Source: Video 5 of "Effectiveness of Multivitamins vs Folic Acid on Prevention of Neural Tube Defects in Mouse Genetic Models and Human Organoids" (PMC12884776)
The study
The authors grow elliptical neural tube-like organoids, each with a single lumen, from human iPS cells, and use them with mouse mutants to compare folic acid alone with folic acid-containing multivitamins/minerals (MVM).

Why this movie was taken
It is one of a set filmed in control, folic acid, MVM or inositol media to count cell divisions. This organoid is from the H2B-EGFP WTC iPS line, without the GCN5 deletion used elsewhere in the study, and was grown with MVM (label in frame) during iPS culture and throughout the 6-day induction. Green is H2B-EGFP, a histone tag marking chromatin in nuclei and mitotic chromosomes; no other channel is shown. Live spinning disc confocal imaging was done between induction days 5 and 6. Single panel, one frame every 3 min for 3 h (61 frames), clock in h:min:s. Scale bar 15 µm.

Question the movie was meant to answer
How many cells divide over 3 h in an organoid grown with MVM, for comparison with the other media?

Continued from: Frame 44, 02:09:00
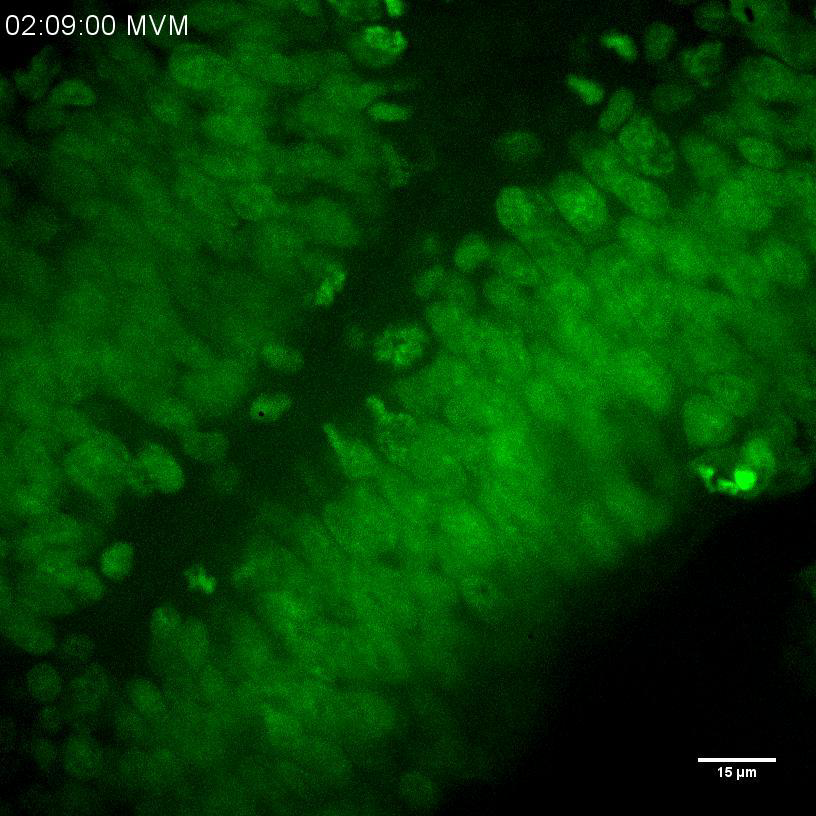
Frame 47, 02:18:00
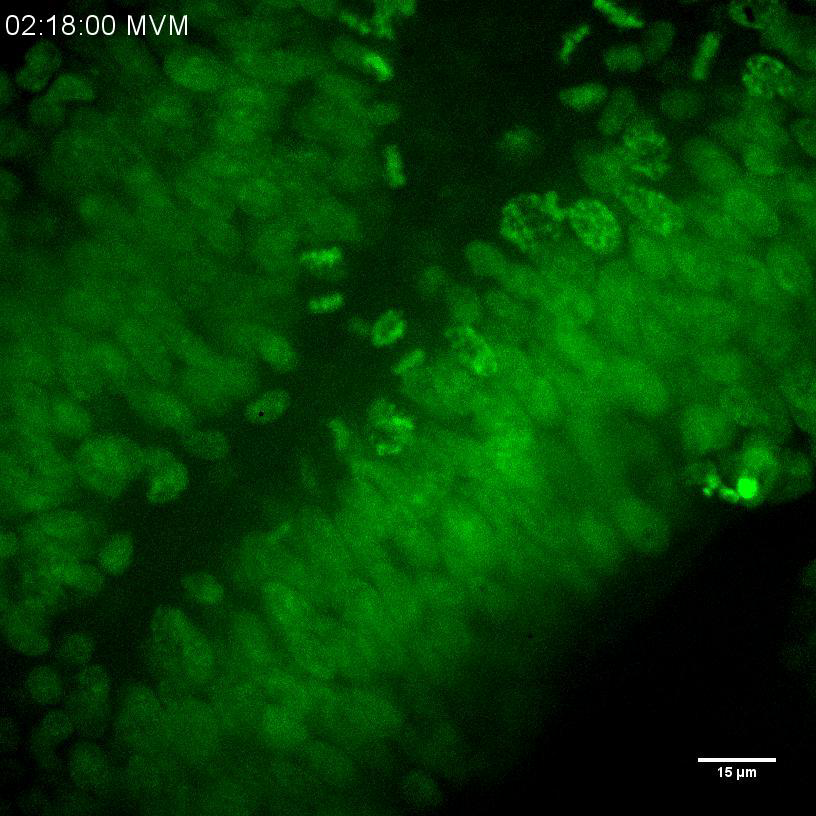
Two more progenitors clearly pass the spindle checkpoint, making twenty-three anaphases begun on camera. The upper-wall figure sharpens into a plate at 132 min, opens into a box at 135 min and yields bars about 9 µm apart, roughly along the wall, by 138 min, as in planar division. Opposite, I accept the parallel bars left open last time: they hold about 11 µm apart through 135 min, while the threaded chromatin beside them becomes a separate prometaphase cell.

The tumbling rosette has probably divided too. It tightens by 135 min, and a ring and a bar lie about 8 µm apart at 138 min, but their shapes do not match, so I do not yet count it.

Mitotic entry surges across the lumen near the top, where two adjacent, fairly smooth nuclei condense coarse threads, as in prophase. A new upper-wall bar lies parallel to the apical surface; it is either a plate whose spindle points at the lumen or one daughter whose sister is out of focus. The remaining lower-end bar rounds and dims like a reforming daughter nucleus, which supports the probable division there.

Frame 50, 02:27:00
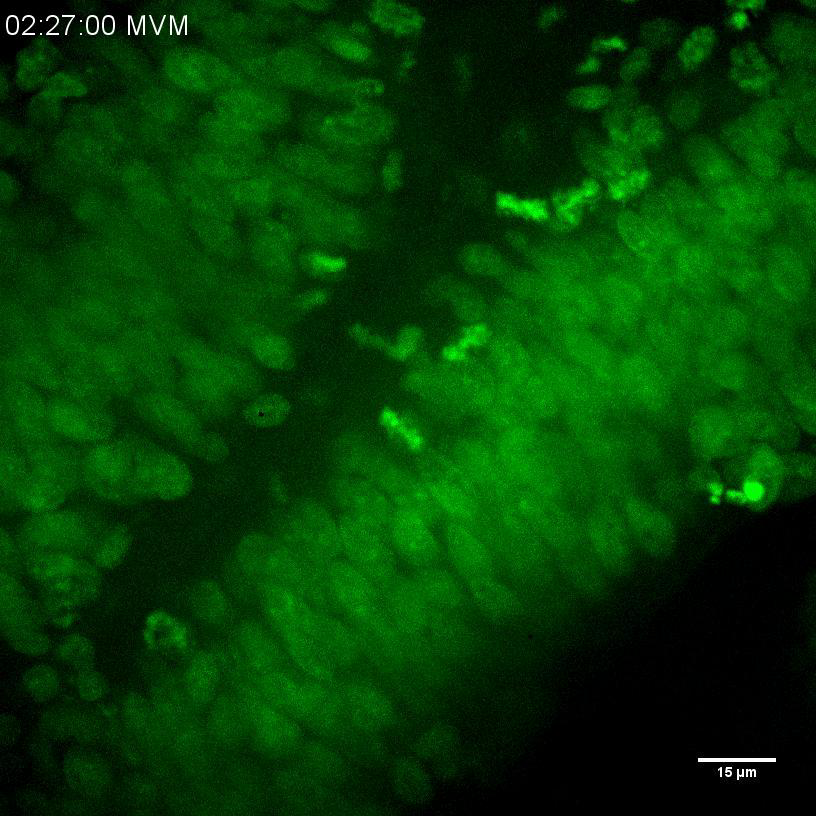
The epithelium is mostly filling its metaphase pool: I see no new anaphase with both sisters in view, so the count stays at twenty-three. At the field's top edge, one plate opens into a box at 141 min and leaves a bar moving inward by 144 min, probably an anaphase with its sister cut off. Nearby, another plate turns between 135 and 144 min and is a box at 147 min, either early anaphase or tilting.

Opposite the upper wall, the two neighbouring prophase cells keep coarse threads until 141 min, become prometaphase rosettes by 144 min, and at 147 min one has a sharp plate and the other an irregular bar. A third progenitor beside them condenses almost in step. Their near-synchrony could reflect recent shared ancestry or chance.

Lower on that wall, two prometaphase cells also align. One holds a plate across the lumen's axis from 141 min, as for planar division; the other's bar, present from 144 min, lies nearly along the wall, so its spindle must turn to divide in plane. Both remain undivided, probably held by the checkpoint.

The unmatched ring and bar dim together, which fits telophase, but the bar is soon lost, so that division stays only probable. The upper-wall bar smooths and dims without splitting, so it was probably a daughter. Toward the lower end, a large nucleus condenses into a prometaphase ring, so entry continues.

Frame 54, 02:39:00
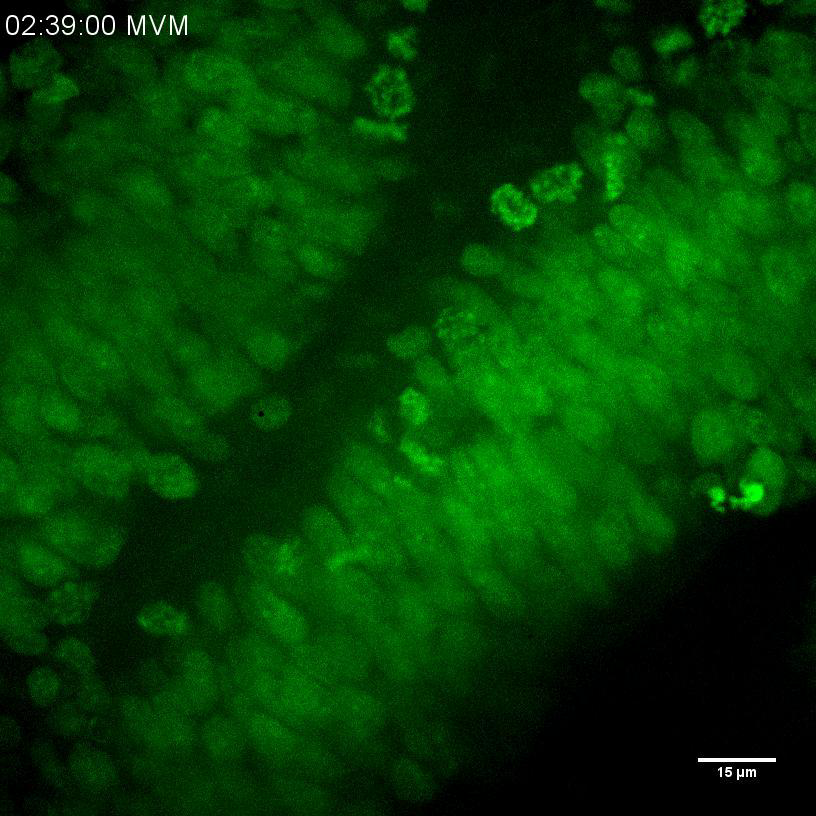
The epithelium keeps most of its progenitors in prometaphase and metaphase, but one more clearly passes the checkpoint, making twenty-four anaphases begun on camera. At the top of the wall opposite, the 147-min box was early anaphase: two bars lie about 9 µm apart at 150 min, hold that spacing and begin to round. They part across the lumen's axis, although the local apical surface there is unclear. On the upper wall beside the field's edge, a rosette at 153 min gives two masses about 9 µm apart at 156 min, one cut off, so I call it probable.

The three near-synchronous neighbours still have not visibly divided: one holds a sharp plate through 156 min and becomes a ring at 159 min, the second alternates between bar and rosette, and the third's bar swings across the lumen's axis. Spindle rotation probably explains this, although the new ring could be early anaphase.

Lower on that wall, the bar lying along the lumen becomes a speckled disc by 150 min, probably a plate turned end-on, whose daughters could separate unseen. The neighbouring plate gives way to several masses at 159 min, probably anaphase, but a second mitotic cell confuses the pairing.

Mitotic entry continues on the upper wall, where a rosette and a bar now sit together. The lower-end ring narrows into a broad plate by 156 min.

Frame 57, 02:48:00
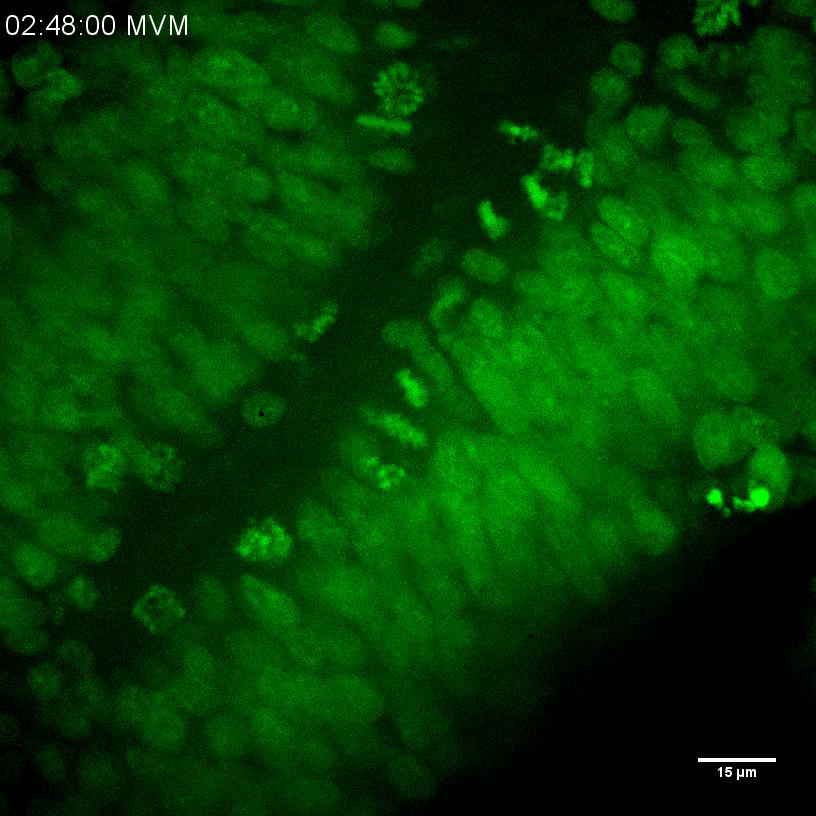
The waiting metaphase pool now begins to empty. In the first of the three near-synchronous neighbours, the ring was early anaphase: two compact bars lie about 10 µm apart along the lumen by 162 min and hold that spacing, as in planar division, making twenty-five clear anaphases begun on camera. The second probably follows, since its disc opens by 165 min into masses about 9 µm apart, apparently obliquely, but the third's chromatin, now a short bar, lies beside them and confuses the pairing.

The speckled disc lower on that wall fades into a smooth crescent, probably one daughter in telophase whose sister lies out of focus. Below it, parallel bars at 162 min support the suspected anaphase, but one is then lost among a neighbour's chromosomes, so I keep it as probable.

The upper-wall rosette and bar persist, so they look like two waiting cells rather than sisters. Two adjacent nuclei on that wall condense threads, showing continued entry. The lower-end plate opens into a box, either early anaphase or a turned plate.

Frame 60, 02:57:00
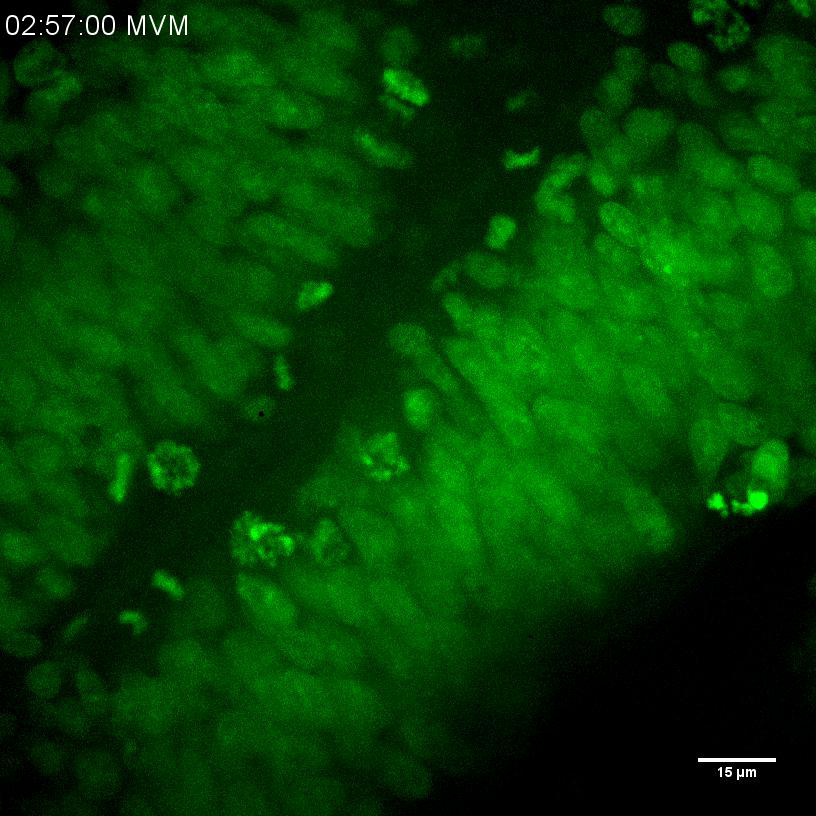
The metaphase pool keeps emptying, and two clear anaphases bring the count to twenty-seven. The lower-end box was early anaphase, since its bars lie about 10 µm apart along the wall from 171 min, as in planar division. On the luminal side of the near-synchronous group, a separate cell's plate, which came into focus from 162 min while the third neighbour's disc was still visible elsewhere, is single at 171 min, splits by 174 min and ends about 11 µm apart, one daughter dimmer and probably leaving focus. The third neighbour's own chromatin smooths and rounds, so it may have divided with its sister hidden. On the upper wall, the waiting bar opens at 174 min and probably yields bars about 8–9 µm apart at 177 min, but the adjacent rosette, now edge-on, confuses the pairing. Two figures further down that wall lie about 16 µm apart, wider than other anaphases here, so I leave them uncounted.

Nearby daughter chromatin rounds and dims, consistent with decondensation. Of the two adjacent prophase nuclei, one now has a plate while its neighbour shows a prometaphase rosette. Across the lumen, a large rosette persists beside a newly threaded nucleus, so entry still replaces dividing cells.

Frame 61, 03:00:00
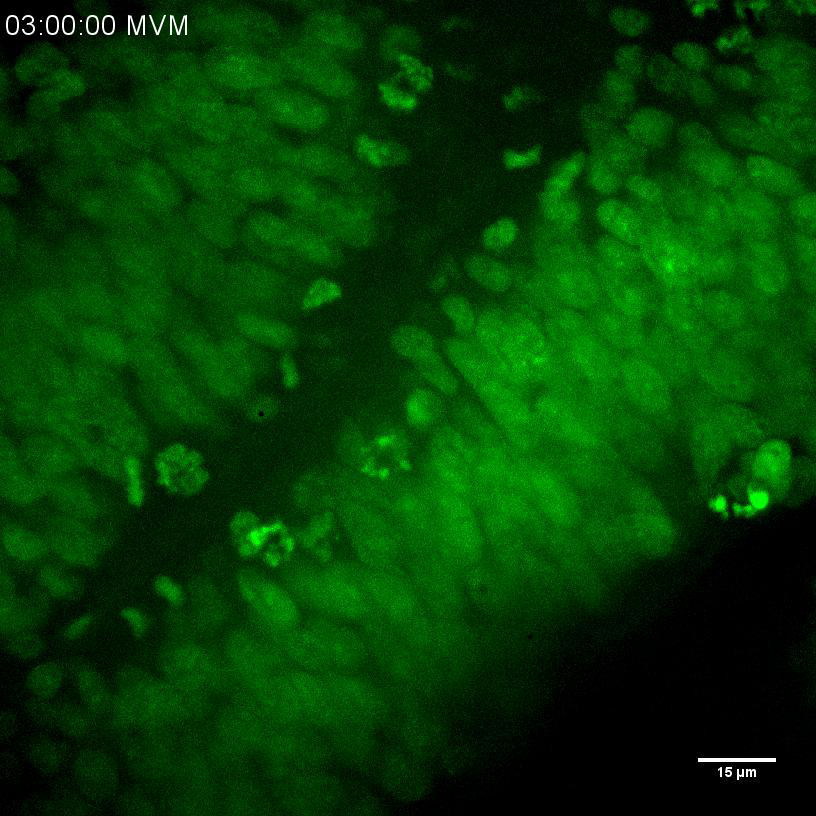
The epithelium ends the 3 h still dividing. Beside the upper wall, a dim progenitor whose plate was single at 174 min and a box at 177 min now shows two bars about 9 µm apart, so my count closes at twenty-eight clear anaphases plus about a dozen probable ones. Its faintness suggests it lies off the focal plane. On the same wall, the edge-on rosette opens into a ring, which fits a tumbling plate but could be early anaphase; the suspected pair beside it stays only probable. Further down, the late plate stays thin and undivided beside its prometaphase neighbour. Opposite, one rosette hollows into a clumped ring, so several progenitors still await alignment or checkpoint release, while a grainy nucleus deeper in that wall may be in prophase.

Earlier daughters finish mitosis. One becomes a smooth oval, consistent with nuclear reformation, and the lower-end pair rounds and dims about 9 µm apart.

Twenty-eight is probably an underestimate of the organoid's divisions, because tilted or out-of-focus divisions escape this section. Only comparison with the other media, ideally per progenitor, could show an MVM effect.

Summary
The wall of this neural tube-like organoid behaves as a proliferating progenitor epithelium. Nuclei sit at many depths, but most mitoses occur beside the lumen, as expected if nuclei move apically to divide. I saw only hints of that movement (about 10 µm in one condensing cell before 00:15).

Mitotic entry is continuous but uneven. Nine clear anaphases begin by 00:57, twenty by 01:57 and twenty-eight by 03:00. Threaded prophase nuclei keep refilling the pool, with clusters of entry around 00:57–01:12 and 02:18–02:27. Prometaphase and metaphase last from several minutes to more than an hour (one cell is condensed from 00:18 and undivided at 01:21), and some plates turn, probably through spindle rotation and a held checkpoint. Chromatid separation then takes about 3–6 min and ends with masses roughly 8–13 µm apart. Many pairs part along the lumen, consistent with planar division that keeps both daughters epithelial, while others look oblique. Daughter chromatin then rounds and dims as nuclei probably reform. At 03:00 cells are still in mitosis.

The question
I count twenty-eight clear divisions starting anaphase in this MVM organoid over 3 h, plus one pair already separating at 00:00. About a dozen more are probable, because crowded chromatin, loss of focus or the field's edge obscures one sister. The best examples are the splits at 00:09, 00:18, 00:36, 00:54, 01:15, 01:48, 02:03, 02:18, 02:42 and 02:51.

The movie answers its question partly. It gives a minimum count for one optical section, not the whole organoid; cytokinesis is inferred from chromatin. The study's control movie shows far fewer mitotic figures at any moment, which is in line with more division in MVM. However, these are two single organoids with different fields and amounts of luminal surface, so an MVM effect needs replicate organoids in control, folic acid and inositol media, normalised to progenitor number.

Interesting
1. Several metaphase figures alternate between bars and rosettes before dividing (for example 00:27–00:48 and 01:36–01:48). Spindles may search for planar alignment, perhaps delaying anaphase. In the fly wing disc, spindle angles also vary widely before anaphase and do not predict division orientation [PMC4958339]. I am fairly confident of the shape changes, less of their cause, since cells can also shift in focus. Volumetric imaging with tubulin and centromere markers, with LGN/NuMA disruption, would test this.

2. Three adjacent progenitors condense almost together at 02:18–02:27; one clearly divides at 02:42 and a second probably by 02:45, while the third's division is not resolved. Shared ancestry, local signals or chance could explain it; confidence is low. Lineage tracing and longer imaging, compared with randomised positions, would separate these.

3. Very bright chromatin globules at the basal edge persist for all 3 h, regrouping without disappearing. This probably marks a dying cell whose clearance is slow, perhaps inside a neighbour. I am fairly confident of pyknosis, not of engulfment. Cleaved caspase-3 staining plus a membrane and phagosome marker would test both, and comparing media would show whether nutrients alter cell death.

